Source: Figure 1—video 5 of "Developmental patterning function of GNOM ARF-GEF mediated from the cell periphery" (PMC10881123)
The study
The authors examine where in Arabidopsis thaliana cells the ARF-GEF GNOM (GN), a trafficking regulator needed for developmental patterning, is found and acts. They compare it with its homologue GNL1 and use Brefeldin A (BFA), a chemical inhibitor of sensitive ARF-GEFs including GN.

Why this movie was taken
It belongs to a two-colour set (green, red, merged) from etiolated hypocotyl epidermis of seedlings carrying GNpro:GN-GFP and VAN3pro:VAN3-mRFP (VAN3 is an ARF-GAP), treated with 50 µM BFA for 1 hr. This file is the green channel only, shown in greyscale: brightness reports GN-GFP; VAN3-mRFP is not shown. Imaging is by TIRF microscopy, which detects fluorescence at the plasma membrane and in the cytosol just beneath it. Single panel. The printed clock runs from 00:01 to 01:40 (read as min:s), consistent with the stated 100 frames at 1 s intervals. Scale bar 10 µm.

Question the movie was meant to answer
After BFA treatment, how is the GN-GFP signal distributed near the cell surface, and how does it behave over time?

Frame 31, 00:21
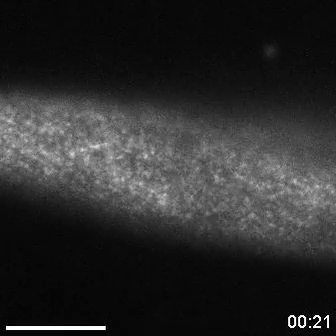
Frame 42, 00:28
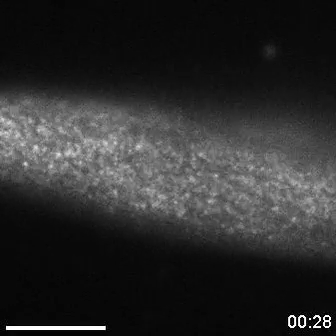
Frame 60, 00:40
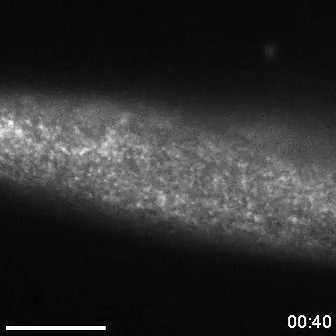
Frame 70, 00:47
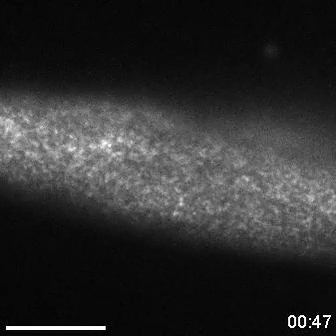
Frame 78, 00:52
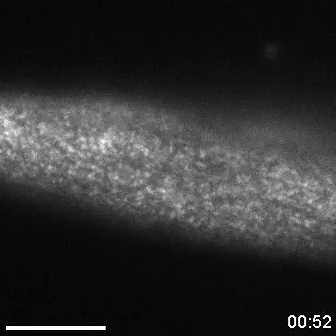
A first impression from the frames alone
Transient GN lines and clumps recur along one shared strip. Seen: the streak at 00:21, the two very bright foci at 00:23, the string at 00:40, the clump from about 00:41, the thin line at 00:57 and the three groups at 01:00 all lie on or within about 1 µm of one narrow strip. The three elongated forms have similar orientations. The notes treated each as a separate, possibly chance, alignment. Inference: independent chance alignments should vary in place and angle, so a hidden linear structure such as a cortical ER tubule, cytoskeletal element or membrane ridge may organise where inhibited GN gathers. A raised stretch of surface that is better lit in TIRF could also favour this strip.

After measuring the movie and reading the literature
No proof that GN streaks share a track
In one cell, brief GNOM streaks and clumps do appear on a strip that is bright anyway, but neither their number nor their angles exceed chance clearly enough to show a hidden track beneath them.

No marker for membrane, ER, actin or microtubules exists in this set, so a hidden structure cannot be tested directly. What can be tested is whether the streaks gather more than chance allows. They do not do so clearly.

GNOM helps to set up polarity in plant tissues. When BFA inhibits it, GN-GFP covers the cell surface with dense, brief dots. The first reader saw several lines and clumps on one strip of one cell. They are there, and the two spots at 00:23 are the brightest in the movie. But of four features tested as lines only the 00:21 streak stands out (99.6th percentile; the others 70th-94th), and the angles differ.

I counted line events and compared them with random movies that keep the same grain and flicker. In two runs of 43, all 12 counts in the strip lay above the random mean, but none was significant (p = 0.07-0.34). Two earlier, smaller runs put the strip above every random movie. The strip was also chosen after the fact, and moving it around the cell puts it at only the 81st-92nd percentile. Strong added streaks were found in 12 of 12 trials by the angle-specific count but seldom by the others, so a faint guide stays possible.

The strip is bright anyway: 97th percentile for GN-GFP and 82nd for VAN3-mRFP in the same cell. Seventeen of 43 bright foci fall there in raw intensity, but 3 of 47 once local brightness is allowed for, whether or not the strip is used for the fit; other fits give 1 to 5. Time-averaged fine texture is shared by both channels. I infer that surface relief or closeness to the coverslip contributes, but real GN density could do the same.

The strip's green contrast also rises from about 1.1 to 1.3 around 00:40-01:00 and falls, with little match in VAN3. Such a swing is at the 82nd percentile of 175 strips in this cell, and swings at least as large occur in 622 of 978 strips in the other BFA movie and 484 of 676 in the mock movie. It is ordinary.

The source paper reports the dense brief dots, not a strip. Plant ER-membrane contact sites can follow filaments, so the idea is sensible, but this movie does not show it. The claim covers one cell only.

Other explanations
1) Hidden linear guide (cortical ER, microtubule, actin): about 10%. For: consistent but non-significant excess (for example 17 versus 8.9, p = 0.07). Against: scattered angles, strip only at the 81st-92nd percentile of moved strips. The test is weak: six added streaks at strength 4 were found in 12/12 trials by the angle-specific count but in only 0-42% by the other counts; at strength 2.5 at most 33%.
2) Local temporary rise of GN or underlying cytoplasm, no line: about 20% as the main cause. For: contrast 1.1 to 1.3, weak match in VAN3. Against its being special: 82nd percentile in this cell and common in videos 3 and 4.
3) Surface ridge, TIRF closeness or wall optics: part of the best explanation. Shared static texture fits; bleed-through not formally excluded, though low frame-by-frame correlation argues against much of it.
4) Video coding may sharpen or prolong features such as the 00:57 line; untested.

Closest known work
Nearest: PMC10881123 (opened, the source): same movie, dense brief BFA puncta; lines or a strip not reported. PMC5100027 (opened, passages): plant ER-membrane contact sites arranged along actin or microtubules; shows cortical dots can follow filaments, but different proteins and no GNOM. PMC8748900 (opened, passages): GNOM with PRAF; RabE1d becomes filamentous in mutants; different protein, intracellular. PMC4635988 (abstract only): NtGNL1a in endocytosis. Naramoto 2010 not opened. Left as new: nothing demonstrated.

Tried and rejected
Drift and saturation rejected. Raw focus clustering (27 of 60 detections) included repeats of the same focus and followed brightness. Small surrogate runs (12 and 9) put the strip above all surrogates; larger runs gave p = 0.07-0.34, and both are reported. In a check cell-wide line events (524) also exceeded 9 of 9 surrogates (432-477), while at the strict threshold 139 lay inside 113-163. Scanning boxes of strip size for the densest place gave 17, within the surrogate range 14-37. Positive controls at strengths 1.5 and 2.5 were mostly missed. The slow-patch SD compares cells of different size and background, so strip-matched contrast replaces it.

